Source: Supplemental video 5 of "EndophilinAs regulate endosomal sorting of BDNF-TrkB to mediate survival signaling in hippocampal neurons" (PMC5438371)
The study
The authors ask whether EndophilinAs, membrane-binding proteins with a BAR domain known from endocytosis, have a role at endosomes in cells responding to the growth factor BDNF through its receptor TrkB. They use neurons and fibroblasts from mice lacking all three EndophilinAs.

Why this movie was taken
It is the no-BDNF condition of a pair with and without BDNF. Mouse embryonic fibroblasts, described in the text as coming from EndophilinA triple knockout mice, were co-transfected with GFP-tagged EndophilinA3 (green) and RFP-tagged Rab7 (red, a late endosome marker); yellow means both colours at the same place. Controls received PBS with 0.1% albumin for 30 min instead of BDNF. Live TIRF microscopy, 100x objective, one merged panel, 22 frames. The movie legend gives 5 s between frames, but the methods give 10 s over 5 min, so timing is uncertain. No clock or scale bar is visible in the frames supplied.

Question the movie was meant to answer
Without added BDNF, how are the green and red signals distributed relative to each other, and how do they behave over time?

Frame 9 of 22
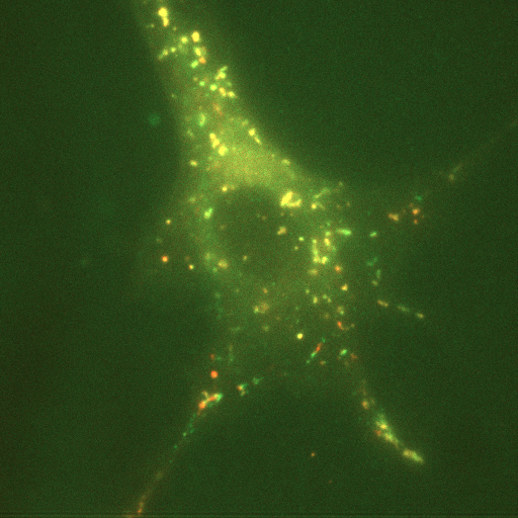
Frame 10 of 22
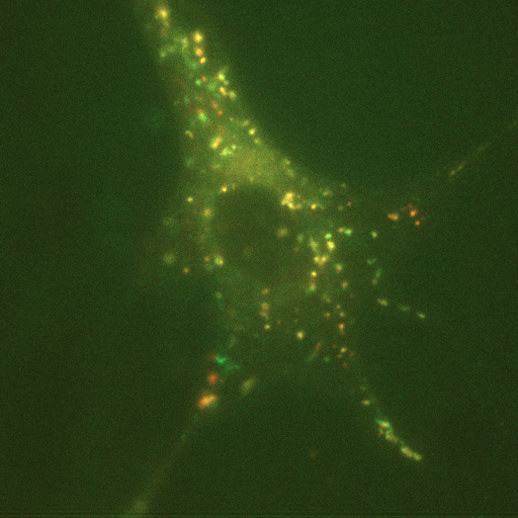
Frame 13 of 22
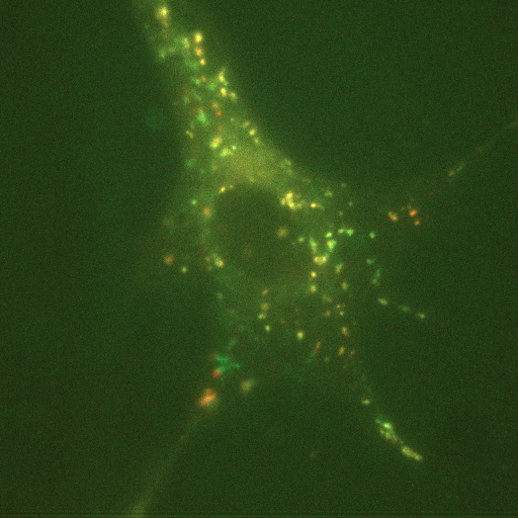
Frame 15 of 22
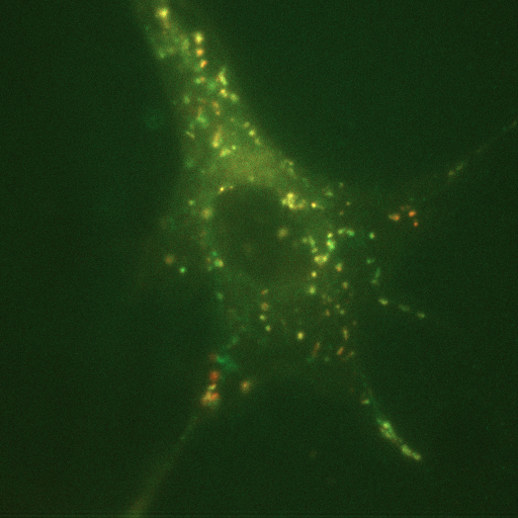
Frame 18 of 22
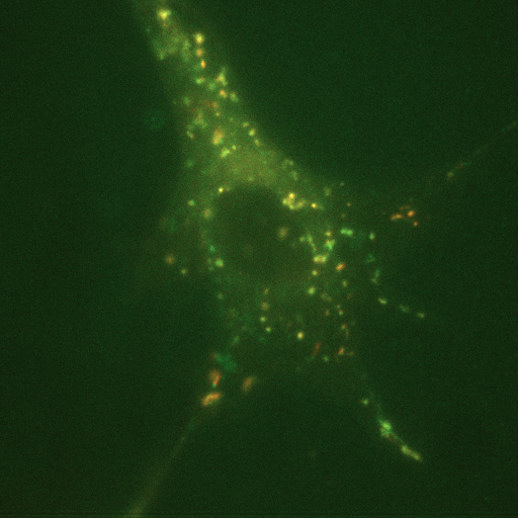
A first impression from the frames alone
EndophilinA3 pulse on a late-endosomal punctum with little change in Rab7. Seen: the punctum becomes steadily more EndophilinA3-rich, about doubling by frames 15-16 according to the earlier notes, then loses about half in one interval while Rab7 changes much less. Slow gain with fast loss resembles build-up and release. RFP bleaching cannot raise the GFP signal, and a focus change should affect both markers. Inference: BAR-protein recruitment to a late endosome preceding carrier release or scission. An EndophilinA3 vesicle docking and leaving fits equally well. It is a single event, and the interval is either 5 or 10 s.

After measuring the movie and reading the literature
One endosome briefly doubles its EndophilinA3 signal
In one cell without added BDNF, one small Rab7-marked dot (1 of 213 followed) more than doubled its EndophilinA3 signal over about four frames and lost half of the signal in one, with little matching change in Rab7; the cause is untested and chance overlap cannot be ruled out.

First, what went against the finding. In this movie green pulses on Rab7 tracks are no commoner than on tracks shifted 12 px away (3 of 217 against 9 of 852, p 0.72), and the mirror event, red pulsing on a steady green spot, passes the same strict filter equally often (1 of 224 against 1 of 213). The mirror event is the defocused neighbour itself. So the evidence is one endosome in one cell.

That one event is real in the pixels. At the left edge of the cell a small dot carrying Rab7 and EndophilinA3 turns green and dull again. Its EndophilinA3 signal goes from 59-65 in frames 10-12 through 98, 122 and 133 to 147 at frame 16, then from 125 to 64 between frames 17 and 18. Rab7 does not follow: aperture sums are 1838, 1472, 1388 at frames 12, 16, 18 while green is 1343, 2780, 1428. Red does step down at frames 14-15, where the display offset also jumps, so 'flat' is approximate. Frames 10-19 are continuous, width is constant, the median of 138 other spots is flat, and pure-green pixels carry almost no red.

What gained the signal is untested. Green and red centres coincide at the pulse and make the same excursion of about 5 px, and no comparable green spot is seen arriving or leaving nearby. This leans towards EndophilinA3 gathering on the endosome or part of it, about 40%. A closely docked or overlapping green carrier, lost sideways or in depth, is almost as likely: the loss is abrupt, brightness follows the excursion (r -0.9), and a vesicle rotating about one pixel away could escape the offset test. A surface burst should not travel with the endosome. Nothing shows scission; no tubule or carrier is visible.

It does not cleanly repeat: 0 of 174 tracks in the short BDNF movie S6, 0 of 238 in S7, and two S8 hits that prove crowded when viewed. A modest S2 excess concerns EndophilinA2 and is only a lead.

The paper reports steady EndophilinA3-Rab7 co-localisation, co-trafficking and tubulation without BDNF, with no single-endosome intensity trace in what I read. The nearest known result is short-lived GFP-endoA3 spots at the plasma membrane (PMC7081352). What remains new is one time course at one Rab7 punctum: well measured, cause undecided, worth little alone.

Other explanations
1) EndophilinA3 vesicle or carrier docking, or overlapping by chance, then leaving, about 38%. FOR: loss within one interval; brightness tracks an out-and-back excursion of about 5 px (r -0.9); pulse rate no higher than on shifted tracks. AGAINST: gradual rise; near-concentric and co-moving through frames 13-17; no isolated green spot seen before or after (exit in depth not excluded).
2) Plasma-membrane endocytic burst of EndophilinA3, about 12%. FOR: GFP-endoA3 surface spots are short lived, about 90% under 30 s (PMC7081352); endophilin patches form and abort (PMC7319585). AGAINST: the green moves with Rab7; the only other rise-and-fall sites found in frames 10-19 (3) are weak, moving or also red.
3) Focus, axial movement or display, about 10%. FOR: the neighbouring defocused disc passes the mirror criterion, 19-51-19 in red on flat green, so the channels can diverge in this block; display offset jumps at 14-15, 15-16 and 16-17. AGAINST: the rise starts at 12-13 and the fall is at 17-18, away from those jumps; constant width; other spots flat; ideal TIRF depth scaling would turn green x2.4 into red about x2.1.
4) Bleed-through or bleaching: not a cause of the green rise; pure-green pixels have R/G near 0, and bleaching cannot raise GFP.

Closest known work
Nearest: PMC7081352 (opened, passages): GFP-endoA3 in live TIRF, about 90% of spots last <30 s, about 10 s typical. Same protein and transience; differs in being at the plasma membrane and without Rab7. PMC5438371 (source, opened): same movie; steady co-localisation and tubulation, no time-resolved gain and loss. PMC7319585 (opened, passages; review): endophilin patches assemble and abort at the plasma membrane. PMC7725609 (opened, passages): EndophilinA2 inferred from fixed cells to be transiently recruited to nascent intracellular vacuoles. PMC12457278 (2025 review, opened by word search only): the words matched only the source-paper reference. Left as new: a single time course of EndophilinA3 gain and loss at one Rab7 punctum, cause unknown.

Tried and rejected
Rejected as explanations: global brightness change, bleed-through, defocus of the target (width constant), splice inside the event, a faint neighbour at about 185,259 (predates the pulse, 3-9 against a loss of about 28), transfer from the disc (green step correlation only -0.41 over nine steps). Rejected as claims: a population of such pulses in S5 (chance and mirror rates equal); repeats in S8 (crowded); EndophilinA2 excess in S1 (flat-anchor 35/850 against 7/1061, but only 2 pass the strict filter). S2 (EndophilinA2 + BDNF) strict 21/728 against mirror 14/1072, p 0.02 uncorrected, is a lead only: a different protein, crowded, mostly unviewed. Thresholds were set after seeing the event; pixel values are display-coded, so fold changes are approximate.

